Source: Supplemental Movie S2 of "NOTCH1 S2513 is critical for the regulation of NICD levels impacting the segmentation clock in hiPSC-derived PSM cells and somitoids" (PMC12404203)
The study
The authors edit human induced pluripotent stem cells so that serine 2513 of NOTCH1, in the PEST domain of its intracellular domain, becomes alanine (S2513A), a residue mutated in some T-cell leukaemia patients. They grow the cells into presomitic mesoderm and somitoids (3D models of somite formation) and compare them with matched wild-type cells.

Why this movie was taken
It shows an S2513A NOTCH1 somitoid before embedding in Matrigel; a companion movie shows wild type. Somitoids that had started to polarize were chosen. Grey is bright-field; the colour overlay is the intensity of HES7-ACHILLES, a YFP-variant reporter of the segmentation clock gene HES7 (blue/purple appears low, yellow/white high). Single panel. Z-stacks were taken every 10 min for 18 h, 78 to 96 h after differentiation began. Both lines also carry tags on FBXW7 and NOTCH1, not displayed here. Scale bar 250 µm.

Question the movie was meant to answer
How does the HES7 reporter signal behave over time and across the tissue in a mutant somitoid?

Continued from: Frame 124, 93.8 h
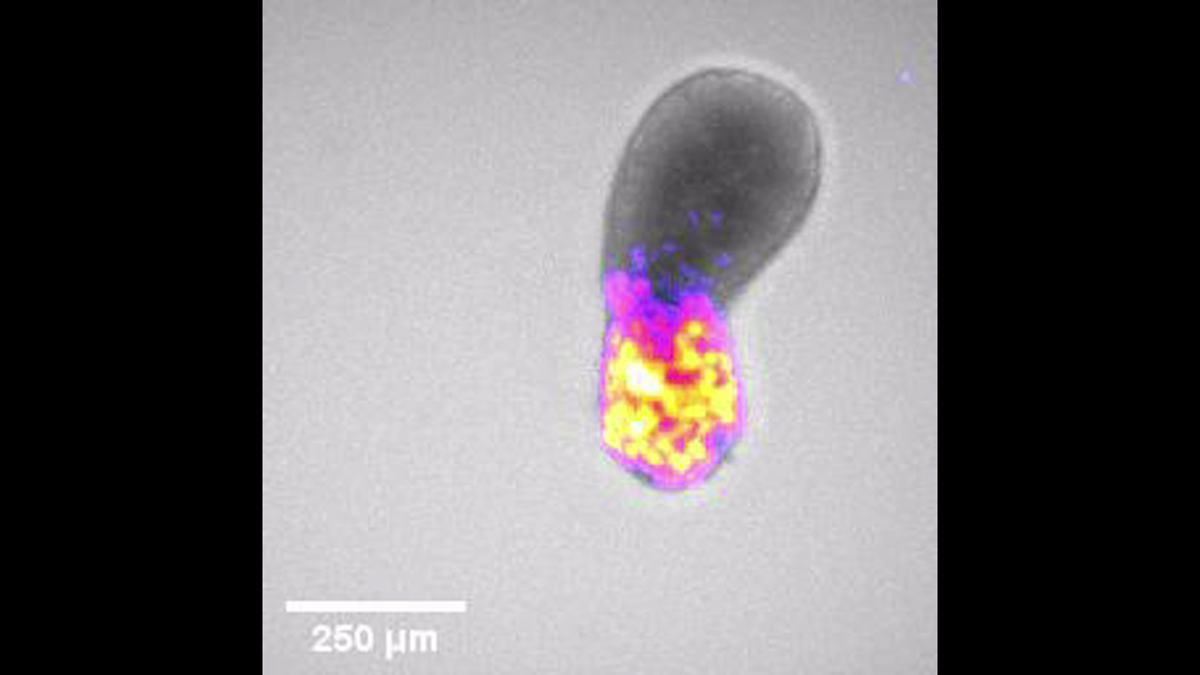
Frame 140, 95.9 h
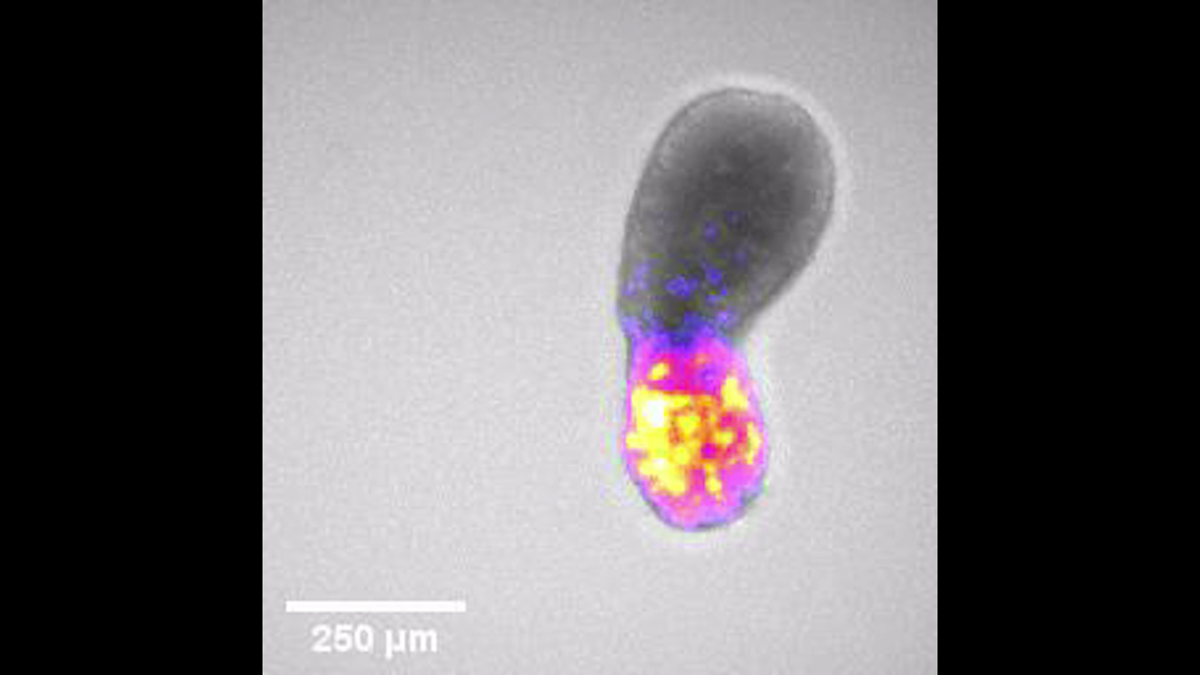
The posterior cells have completed the fourth HES7 switch-off. The fall that began near 93.4 h ran on without interruption until about 95.1 h and then levelled out. By 95.9 h the outer 40 to 50 µm is mostly intermediate in HES7-ACHILLES, as low as at any earlier tip low, so the feedback has not weakened over the movie. The low has lasted longer than before, though: it lies almost 6 h after the last one near 89.6 h and no new rise has begun.

The two flanks have separated. Along one, cells between the tip and the boundary stayed bright throughout, while the opposite flank dimmed along with the tip. Strong cells now lie mainly mid-tissue on the bright flank, so neighbouring territories at the same distance from the tip are out of step. That fits loose coupling, or cells on one side that fail to switch off; a simple posterior-to-anterior wave does not explain it.

Beside the maturation boundary the core has not brightened again, which leaves trough and clock exit unresolved. The flank patch that reached furthest anterior has faded, probably by clock exit, and this rather than any refilling of the notch leaves a straighter edge. The strong front has not advanced.

Scattered weak cells persist ahead of the boundary. The somitoid lengthened by roughly 25 µm, and no separate somite is visible.

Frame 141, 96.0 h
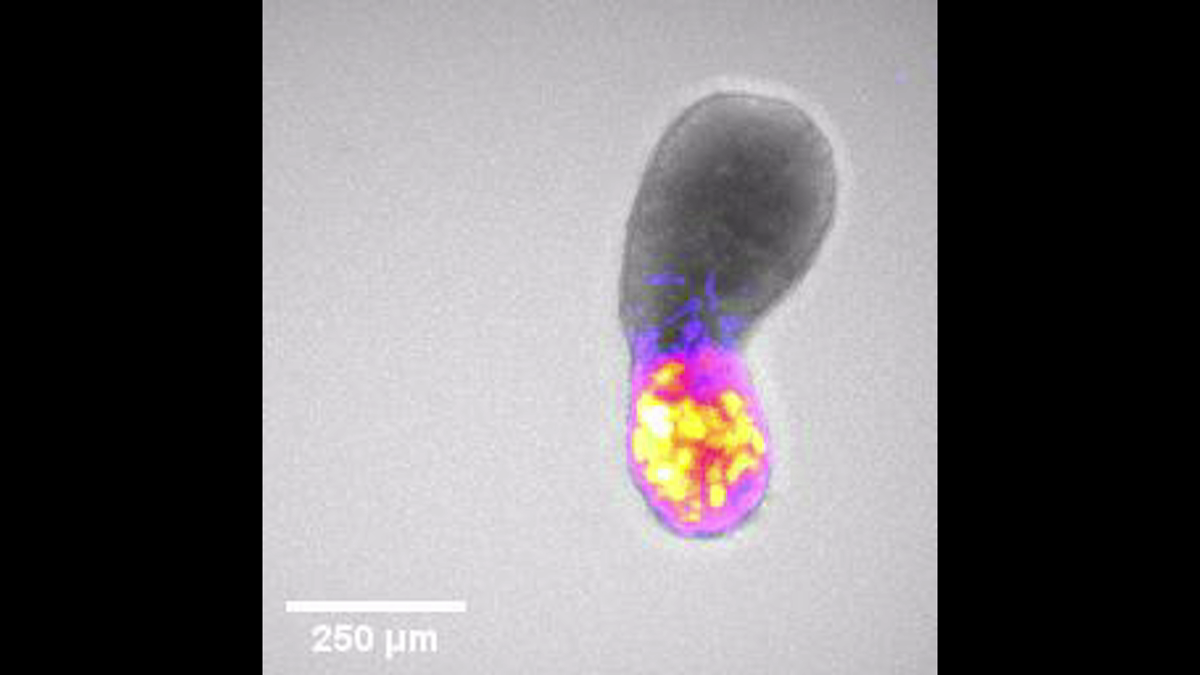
The clock has barely moved on in this last step: the posterior cells remain in the low after the fourth HES7 pulse. The outer tip is still mostly intermediate in HES7-ACHILLES, with one weaker pocket near a corner, and no renewed rise is established. Mid-tissue cells are slightly brighter, including on the flank that had dimmed. This would fit the fourth pulse reaching them after the tip, but one step is too short to separate that from cell-to-cell flicker. The cells beside the maturation boundary have not clearly brightened, and the anterior domain stays almost silent.

Over the movie, the mutant's posterior cells switched HES7 off and on repeatedly, with tip lows 4.2, 4.6 and then nearly 6 h apart and all about equally deep, so S2513A does not stop the clock here. Middle cells peaked only three times, near 80, 86 and 92 h, about 6 h apart. That would fit a clock slowed by longer-lived NICD, as found with drugs in chick and mouse tissue [PMC4601006], but normal slowing of maturing cells could also lengthen the middle's cycle. The waves stayed patchy, and only the wild type can show whether either feature is abnormal.

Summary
In the somitoid, posterior presomitic mesoderm cells run a segmentation clock. From other work, NOTCH drives HES7, HES7 represses its own gene, and rapid protein turnover allows the next cycle; alanine at S2513 abolishes NICD binding to FBXW7 in cultured cells [PMC6607002]. At 78.0 h HES7-ACHILLES was high through the narrow, presumably posterior end. Tip cells peaked near 79, 82.2, 87.6 and 92.8 h and reached lows near 80.8, 85.0, 89.6 and from about 95.1 h, all about equally deep. Mid-tissue cells followed with peaks near 80, 86 and 92 h, so the lag behind the tip grew from about 1 to over 4 h, consistent with posterior-to-anterior phase waves. At the end one flank stayed bright while the other dimmed with the tip. Anterior cells lost reporter by about 85 h and stayed almost silent, probably because they matured out of the clock. Meanwhile the somitoid grew from about 420 to over 600 µm long and developed a waist near the boundary. No separate somite appeared.

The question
HES7 keeps oscillating in this mutant somitoid, confined to the posterior domain. Tip lows were 4.2, 4.6 and nearly 6 h apart, but mid-tissue peaks were about 6 h apart. In the companion wild-type somitoid, mid-tissue cells peaked four times, near 80, 85, 90 and 94.5 h, about 4.7 h apart. There the strong front swept out and back by roughly 120 µm each cycle; in the mutant it swung about 90 µm at first and about 40 µm later, so its waves look slower and more blurred. A slower clock is what longer-lived NICD predicts [PMC4601006]. Still, this is one somitoid of each genotype with near-saturated overlays whose scaling may differ, so the difference cannot be assigned to S2513A from these movies alone. Absolute times are also uncertain: each movie holds 98 distinct images, which at 10 min apart would span about 16 h rather than 18 and shorten every interval by about a tenth, equally in both.

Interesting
1. The clock-competent domain stays about 250 to 280 µm long from 85.1 to 96.0 h while the silent domain grows from about 220 to 350 µm. Posterior replenishment may balance maturation. The measurement is fairly sure, the mechanism is not. Test it by photoconverting tip cells, imaging TBX6 and MESP2 reporters, and altering WNT or FGF.

2. The waist lies near the reporter boundary and is conspicuous by 90.9 h. The wild-type somitoid forms one too, so it is not peculiar to the mutant. Maturing cells may change adhesion or tension. The coincidence is clear, but causation is a guess. Test it with cadherin and phospho-myosin staining, laser cuts and myosin inhibition.

3. Neighbouring cells differ strongly, and from about 94 h one flank is brighter. The overall spread in cell brightness is similar in the wild type, so patchiness alone is not a mutant effect; the flanks falling out of step may reflect loose coupling. I am moderately sure of the mosaic, but overlapping depths could contribute. Track single nuclei in unsaturated stacks, in both genotypes, with and without partial NOTCH inhibition.

